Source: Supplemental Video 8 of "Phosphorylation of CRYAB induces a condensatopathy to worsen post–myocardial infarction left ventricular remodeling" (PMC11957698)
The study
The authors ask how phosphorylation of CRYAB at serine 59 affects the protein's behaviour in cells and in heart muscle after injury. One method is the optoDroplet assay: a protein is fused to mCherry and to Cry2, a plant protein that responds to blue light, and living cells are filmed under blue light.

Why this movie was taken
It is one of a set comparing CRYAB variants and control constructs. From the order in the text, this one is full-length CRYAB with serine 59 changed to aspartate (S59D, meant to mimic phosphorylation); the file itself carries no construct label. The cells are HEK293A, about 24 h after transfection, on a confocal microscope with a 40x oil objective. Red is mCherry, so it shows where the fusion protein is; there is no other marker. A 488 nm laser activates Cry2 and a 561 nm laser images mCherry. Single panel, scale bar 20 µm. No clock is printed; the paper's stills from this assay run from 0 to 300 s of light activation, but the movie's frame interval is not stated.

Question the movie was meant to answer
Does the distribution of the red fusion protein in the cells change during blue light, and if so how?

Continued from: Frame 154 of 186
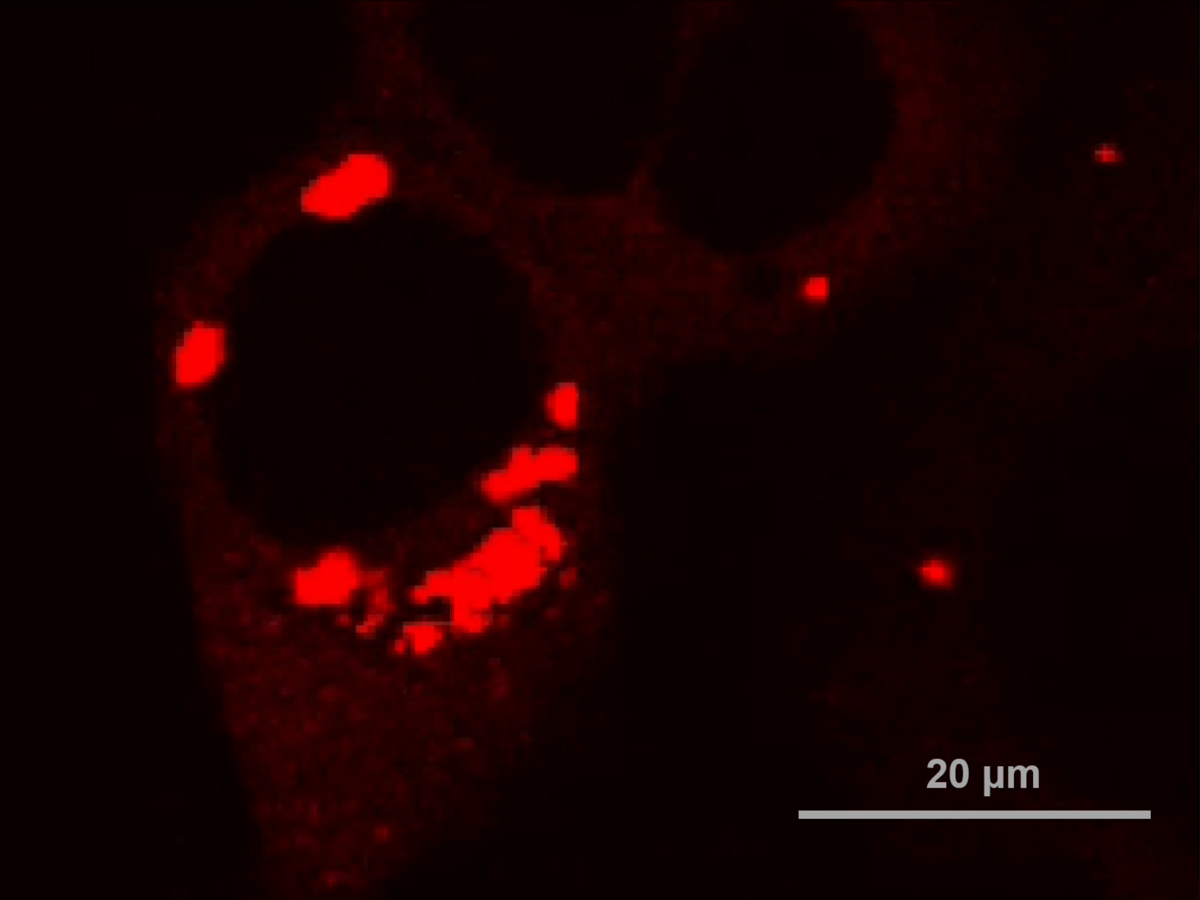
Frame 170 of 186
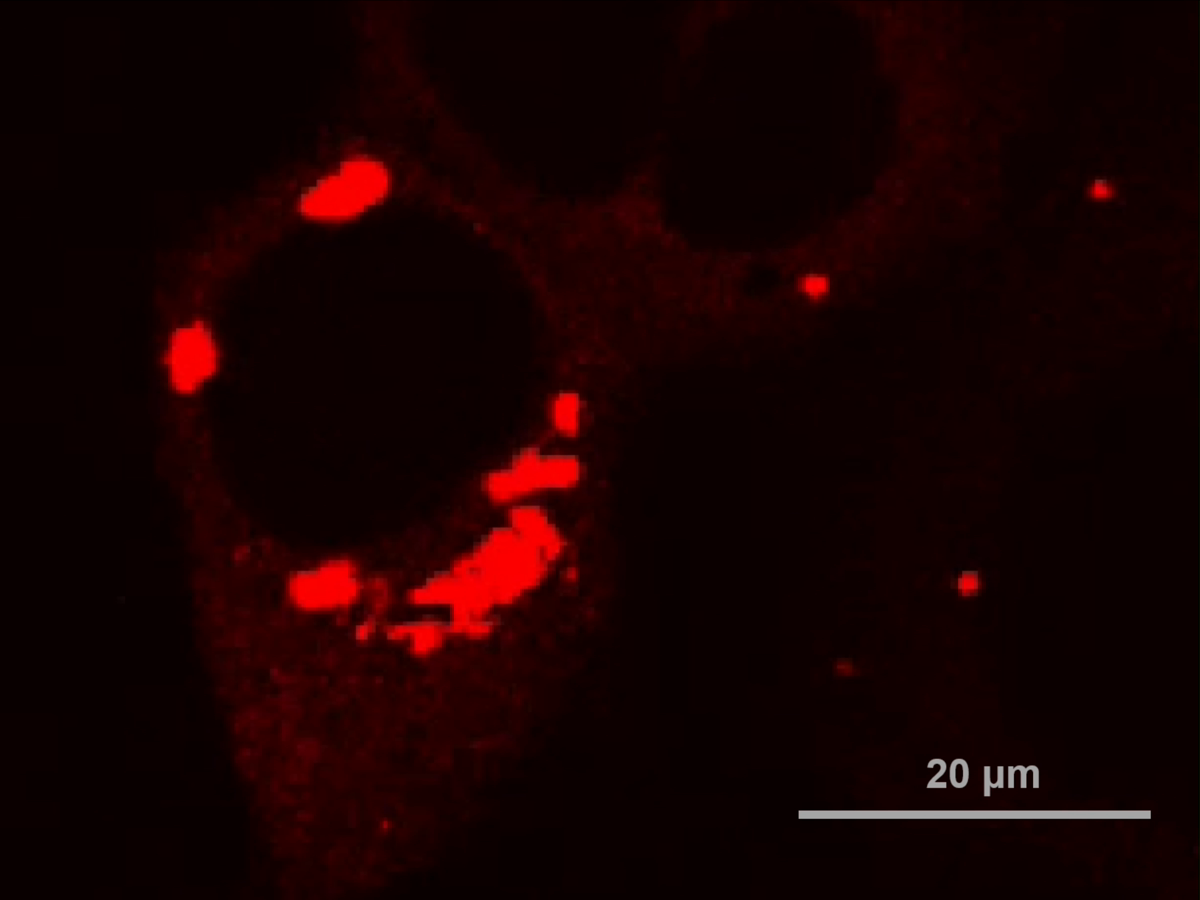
The S59D CRYAB bodies are still displaced without being remodelled. The body that had moved inward on one flank of the nucleus returns outward by about 0.4 µm, and the one below the nucleus moves a further 0.3-0.4 µm away from it. The nucleus shows no lasting change in width. This quick reversal supports passive carriage by nuclear or cytoplasmic movement. The upper lobe stays detached, and small fragments along the main mass's lower edge remain separate, so nothing has flowed together.

One faint speck in the lower cytoplasm now recurs at nearly the same place in most frames. It is probably a real small assembly held in place, but a single weak speck does not show that light is nucleating the dilute pool.

In the neighbours, three puncta each move roughly 1.5-2 µm, mainly at the end and in different directions, which excludes simple stage drift. The outermost dims and then recovers, and the faintest comes and goes, again favouring focal movement. The bright one ends smaller, so its earlier brightening need not reflect lasting recruitment. The punctum beside the nucleus stays put.

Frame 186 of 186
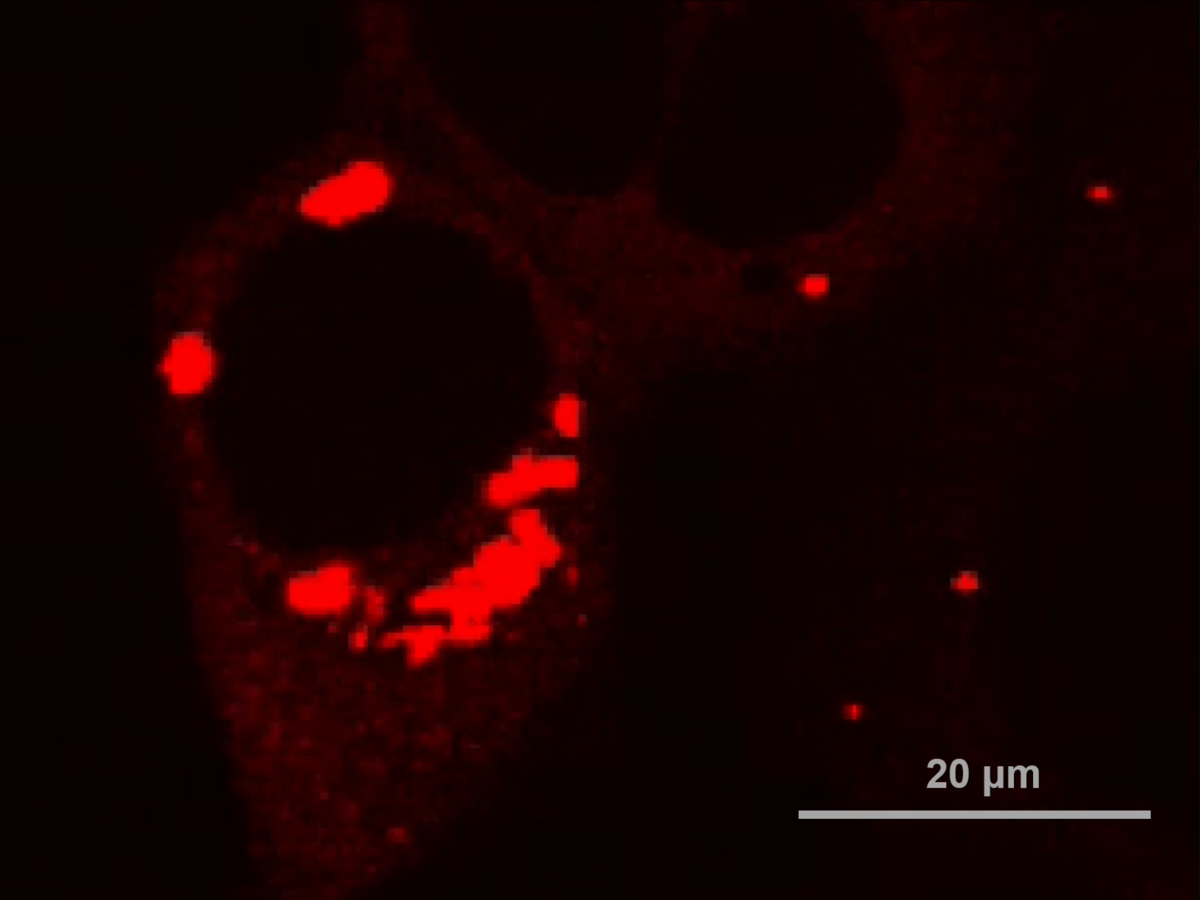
The S59D CRYAB bodies end the movie as firm, separate units. Those on the flank opposite the main cluster and below the nucleus shift only about 0.2-0.4 µm, and the lobed mass stays notched. The upper lobe draws a little closer to the mass, and the seam between them narrows and partly fills around frame 182 before dimming again slightly. The two keep their outlines, so this is contact at most, not fusion. The body on the opposite flank looks slightly rounder at the end, but its long neighbours do not, so a change of optical section is likelier than liquid relaxation.

In the neighbours, the faintest punctum lingers and dims, then moves about 2.5 µm late and brightens. Another wanders more than 1 µm and returns, and the outermost again dims and partly recovers. These assemblies are mobile without merging.

The recurring speck in the lower cytoplasm persists but shifts nearly 1 µm, so it is only loosely held. The pool around it is no dimmer than at the start, so blue light produced no clear new condensation from it. The bodies present from the start behave like gel or solid, although saturation hides recruitment, and only photobleaching recovery could test their internal exchange.

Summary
Blue light makes Cry2 self-associate, testing whether crowding its partner, presumably S59D CRYAB, drives the fusion protein from a dilute pool into condensates. In the brightest HEK293A cell, large mCherry-positive bodies already surround the nucleus in frame 1, alongside a dim cytoplasmic pool. They persist to frame 186 without clear coalescence or lasting rounding. The upper lobe's neck with the main mass fills in by about frame 48, thins from about frame 65, is widest open (about 1 µm between the brightest parts) at frames 132-154, and narrows again near the end. Contacts therefore form and loosen while the pieces keep their outlines, which suggests gel-like or solid material, probably formed before filming. The bodies are not stationary: they shift by about 0.7-3 µm overall, mostly in the same direction as the nucleus, which moves about 1.5 µm. The small body beside the nucleus moves furthest. The dilute pool is not depleted, and most faint specks vanish, though one recurs from about frame 149. Neighbouring cells hold a few small puncta that wander several microns and repeatedly dim and recover, mostly consistent with focal movement. The file holds only about 74 distinct images and repeats the first until frame 13. The true interval is unknown, so rates cannot be given in seconds.

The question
The distribution changes mainly by movement of existing bodies, with no clear transfer of protein from the dilute pool into new condensates. Frames 1 and 186 show largely the same large bodies and a persistent dim pool; frames 48 and 132 bracket the lobe's separation. In Supplemental video 2 of the same set (construct not labelled), dozens of puncta appear in a diffuse cell, and the same measure of graininess rises about sevenfold; here it stays flat. The movie answers partly. Frame 1 is not a confirmed pre-light baseline, so very early condensation could be missed. Saturation hides recruitment into large bodies, and one optical plane makes punctum counts unreliable. With one strongly expressing cell, an inferred construct identity and no control within the movie, it cannot show what S59D changes relative to other variants.

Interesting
1. The small body beside the nucleus moves about 3 µm toward the main cluster, roughly twice as far as the nucleus, and approaches the upper lobe by roughly 1 µm, without fusing. Cytoplasmic or cytoskeletal carriage could explain this. The neighbours' nuclei shift about 0.6 µm the same way, so a small part may be drift. Confidence is high for the displacement, low for the cause. Imaging nuclei and microtubules, with and without nocodazole, would test it.

2. Most of the large bodies gather on one side of the nucleus and resemble aggresomes. They could hold misfolded fusion protein instead of reversible condensates. Confidence is low without markers. Staining for vimentin, γ-tubulin, ubiquitin and p62 would test identity; unsaturated photobleaching recovery and light-off imaging would test exchange and reversibility.

3. The dimmer cells hold only a few small puncta, suggesting that assembly depends on expression level. Confidence is moderate for the contrast, low for a threshold, because few cells are visible. Titrating expression and measuring dilute and condensed protein across many cells in three dimensions, before and during light, would test it.

